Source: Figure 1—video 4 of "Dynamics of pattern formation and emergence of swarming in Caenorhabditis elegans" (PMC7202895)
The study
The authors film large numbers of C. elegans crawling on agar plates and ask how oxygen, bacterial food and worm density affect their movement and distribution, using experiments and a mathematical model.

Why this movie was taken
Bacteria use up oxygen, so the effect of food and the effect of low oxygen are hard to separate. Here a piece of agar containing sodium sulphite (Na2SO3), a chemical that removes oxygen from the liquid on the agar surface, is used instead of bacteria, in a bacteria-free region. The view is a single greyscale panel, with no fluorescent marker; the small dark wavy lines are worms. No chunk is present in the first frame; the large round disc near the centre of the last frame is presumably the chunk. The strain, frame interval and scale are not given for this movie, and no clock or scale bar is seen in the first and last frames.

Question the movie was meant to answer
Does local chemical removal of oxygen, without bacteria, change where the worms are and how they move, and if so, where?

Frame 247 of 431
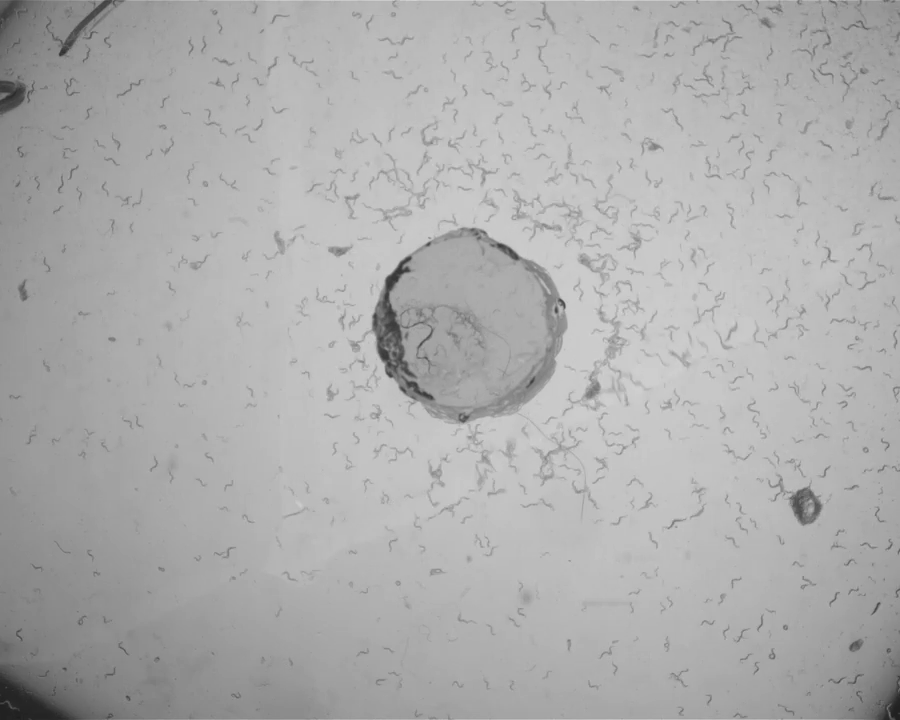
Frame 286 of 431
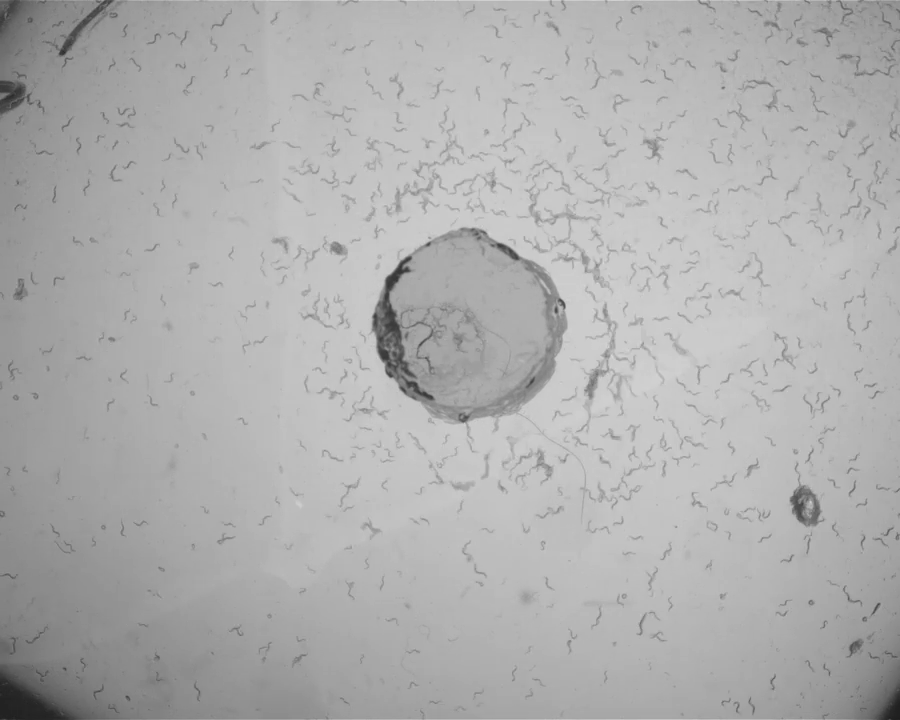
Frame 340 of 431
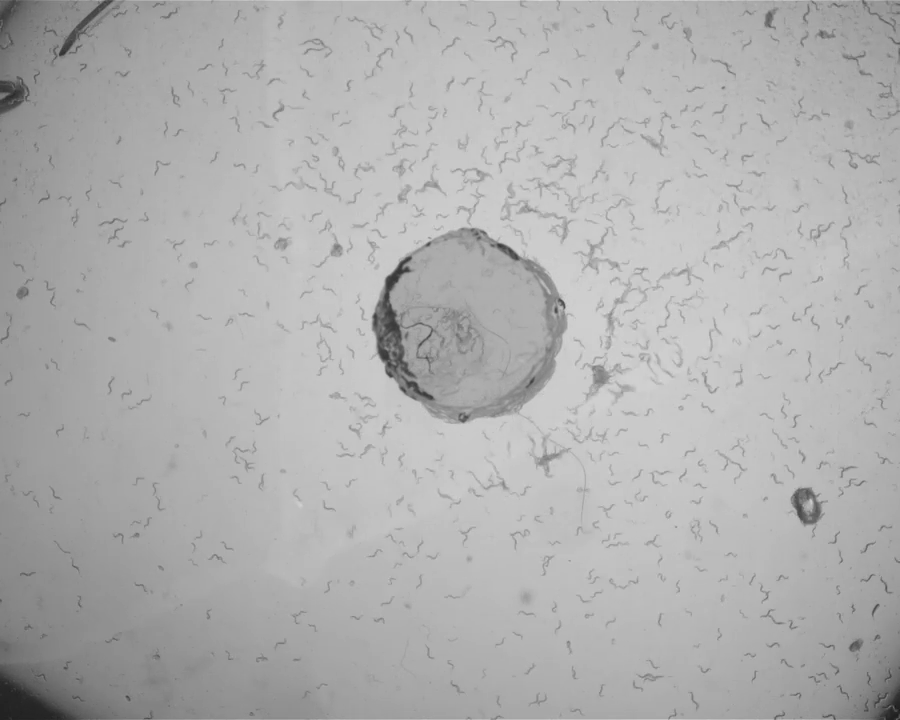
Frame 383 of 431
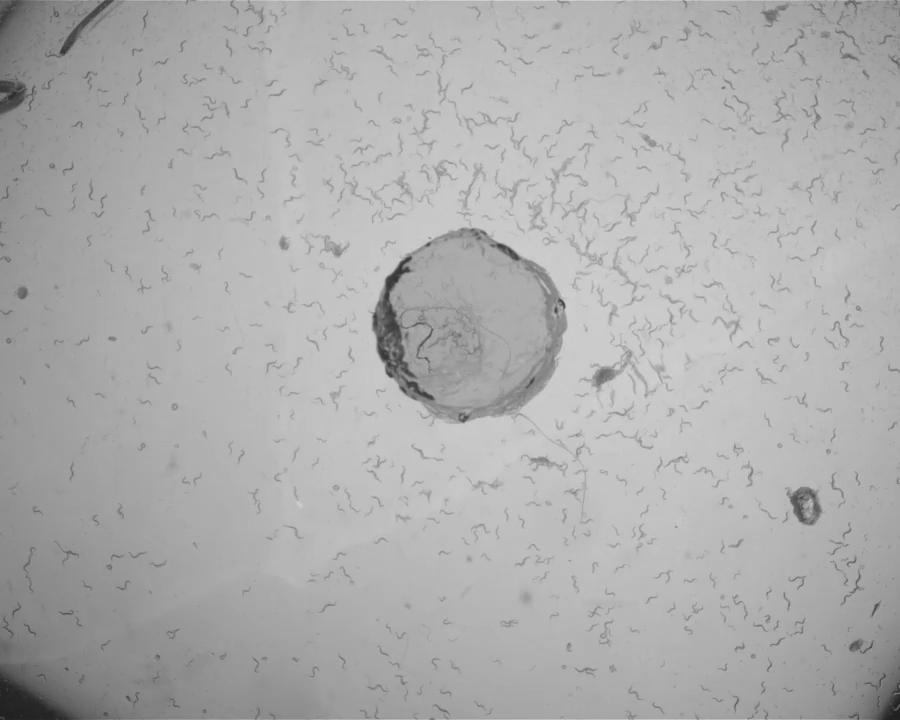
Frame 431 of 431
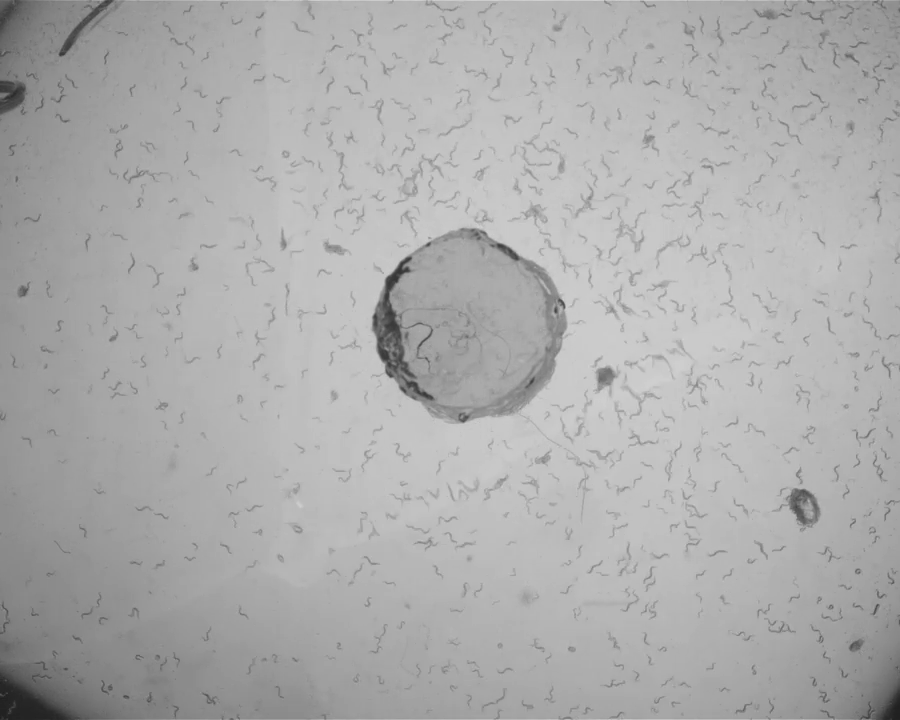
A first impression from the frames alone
A worm knot stays behind as the surrounding zone moves outward, and ends near or inside the strip other worms avoid. Seen: the knot forms at the low end of the chain by about frames 173–185 and shifts outward by about a body length by frame 332. It then stays almost exactly in place to frame 431, darkening and becoming isolated. The halo's inner edge retreats to about three body lengths from the rim, while the knot sits about two body lengths out. It therefore seems to occupy ground that lone worms have left. Inference: the members may be tangled, immobilised or dead, or held by a wet film or a surface pit. The clump might also shield its members from salt or suppress their escape. A purely gradient-following clump should have moved with the border. The notes record that it lasted, but not that it decoupled from the moving border.

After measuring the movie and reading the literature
Living worm knot persists at low-oxygen zone's border
Around one oxygen-absorbing agar chunk, one tight knot of living worms outlasted the loosening ring, but it sat on the ring's inner border, crept slowly outward, and had formed beside a soft grey blob that was on the plate before the chunk.

When a piece of sulphite-soaked agar is set among worms on food-free agar, a ring of worms forms just off its rim and later loosens. The first reader saw a dark knot outlive the ring and proposed that it was left behind on ground other worms avoid, perhaps because its members were tangled, dead or trapped. All that follows rests on one knot in one plate. Survival, traffic of single worms, oxygen at the knot and repetition could not be tested.

The knot is real. A mesh on the lower right flank condenses at frames 142-180 and stays compact to the end while the rest of the near ring falls from 123 to 73 worm-equivalents. Its core darkens mainly by packing: mass within 13 px rises from 7 to 10-11, but mass within 28 px stays at 13-17.

Two parts of the claim fail. First, the knot is neither fixed nor stranded. Its gap from the rim grows from 43 to 52 px, about half a body length. In its own sector the inner border moves from 22 to about 37 px, and coverage at the knot's distance (0.19) is near that of the halo (0.21-0.23), well above the bare strip (0.04-0.08). A peak-based border gives 46-50 px, right at the knot. The last border estimate is noisy (14-46 px), the knot protrudes slightly, and the ring's crest did move past it. Still, this meets the reader's own refuting condition.

Second, it contains living worms. Bodies project and change in every frame, and grey-level change stays at 9-10 against 0.2-0.3 on the fixed chunk edge. A dead core is not excluded.

The knot also has a likely starting point. A soft grey blob lay 7 px from its birthplace before the chunk arrived, often with a worm attached; 2-4% of random ring sites lie that close to a speck. Once the knot had moved off, the blob was gone, though one of five comparison specks also vanished with no knot. Of three other lasting clumps, two predate the chunk, so clumps do not need the sulphite.

The best explanation is ordinary aggregation, probably seeded by the blob; cohesion by water film, edge reversal or local oxygen use is inferred. Food-free clumps held by surface tension (PMC6379388) and clusters that stay in place on food (PMC6522220) are published. The source reports aggregation here, and its still shows such clumps, without following them. No other opened movie repeats the experiment with worms. What is left is a small hint that a clump's history matters.

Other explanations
1. Pure self-aggregation with no seed (about 35%). For: the bottom clump (541,460) has no proven pre-chunk blob, and worms mesh along the whole ring. Against: the 7-px coincidence, 2-4% by chance.
2. Dead, immobilised or salt-killed members (about 3% for most members). Against: change of 9-10 versus 0.2-0.3 and protruding worms. A dead core is not excluded.
3. Fixed pit or wet spot (about 5%). Against: the knot moved about 14 px around frames 280-300 and kept creeping, and the spot is then empty. A soft object carried inside the knot is not excluded.
4. Decoupled knot in ground that lone worms avoid (about 5%). Against: edge and coverage in its sector. For: slight protrusion, low coverage on the chunk side, crest moved past it.
5. Optical artefact (about 1% for the knot). The bright line and blurred worms beside the knot probably come from the lid, because the line's layout changed when the chunk was placed.

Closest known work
Nearest: PMC6379388, Sugi 2019 (opened, passages). Same: living C. elegans on food-free agar held together by the surface tension of water, with simple compact aggregates at high humidity. Differs: far higher density, no oxygen sink, no seed.
PMC6522220, Ding 2019 (opened, passages). Same: clusters that stay in place while individuals enter and leave. Differs: on food.
PMC12757804, 2025 (opened). Same: starved worms gather and stay on a soft pre-existing material. Differs: days, webs.
PMC7202895 (source, passages): same plate; does not follow the knot.
PMC4445038 (abstract only): starved L1 aggregation.
Left as new: only that one such clump outlasts a loosening ring at a chemical oxygen sink.

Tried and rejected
Knot gains recruits: my first reading, withdrawn; mass within 28 px is nearly flat. Most members dead: rejected. Inside the avoided strip: rejected. Fixed anchor: rejected. Plate drift and repeated frames: checked. Checks failed on code errors and a check returned nothing; redone in checks. Early frames of a check locked on the chunk edge and were not used. The speck at (805,505) is a poor still control because worms crawl on it.

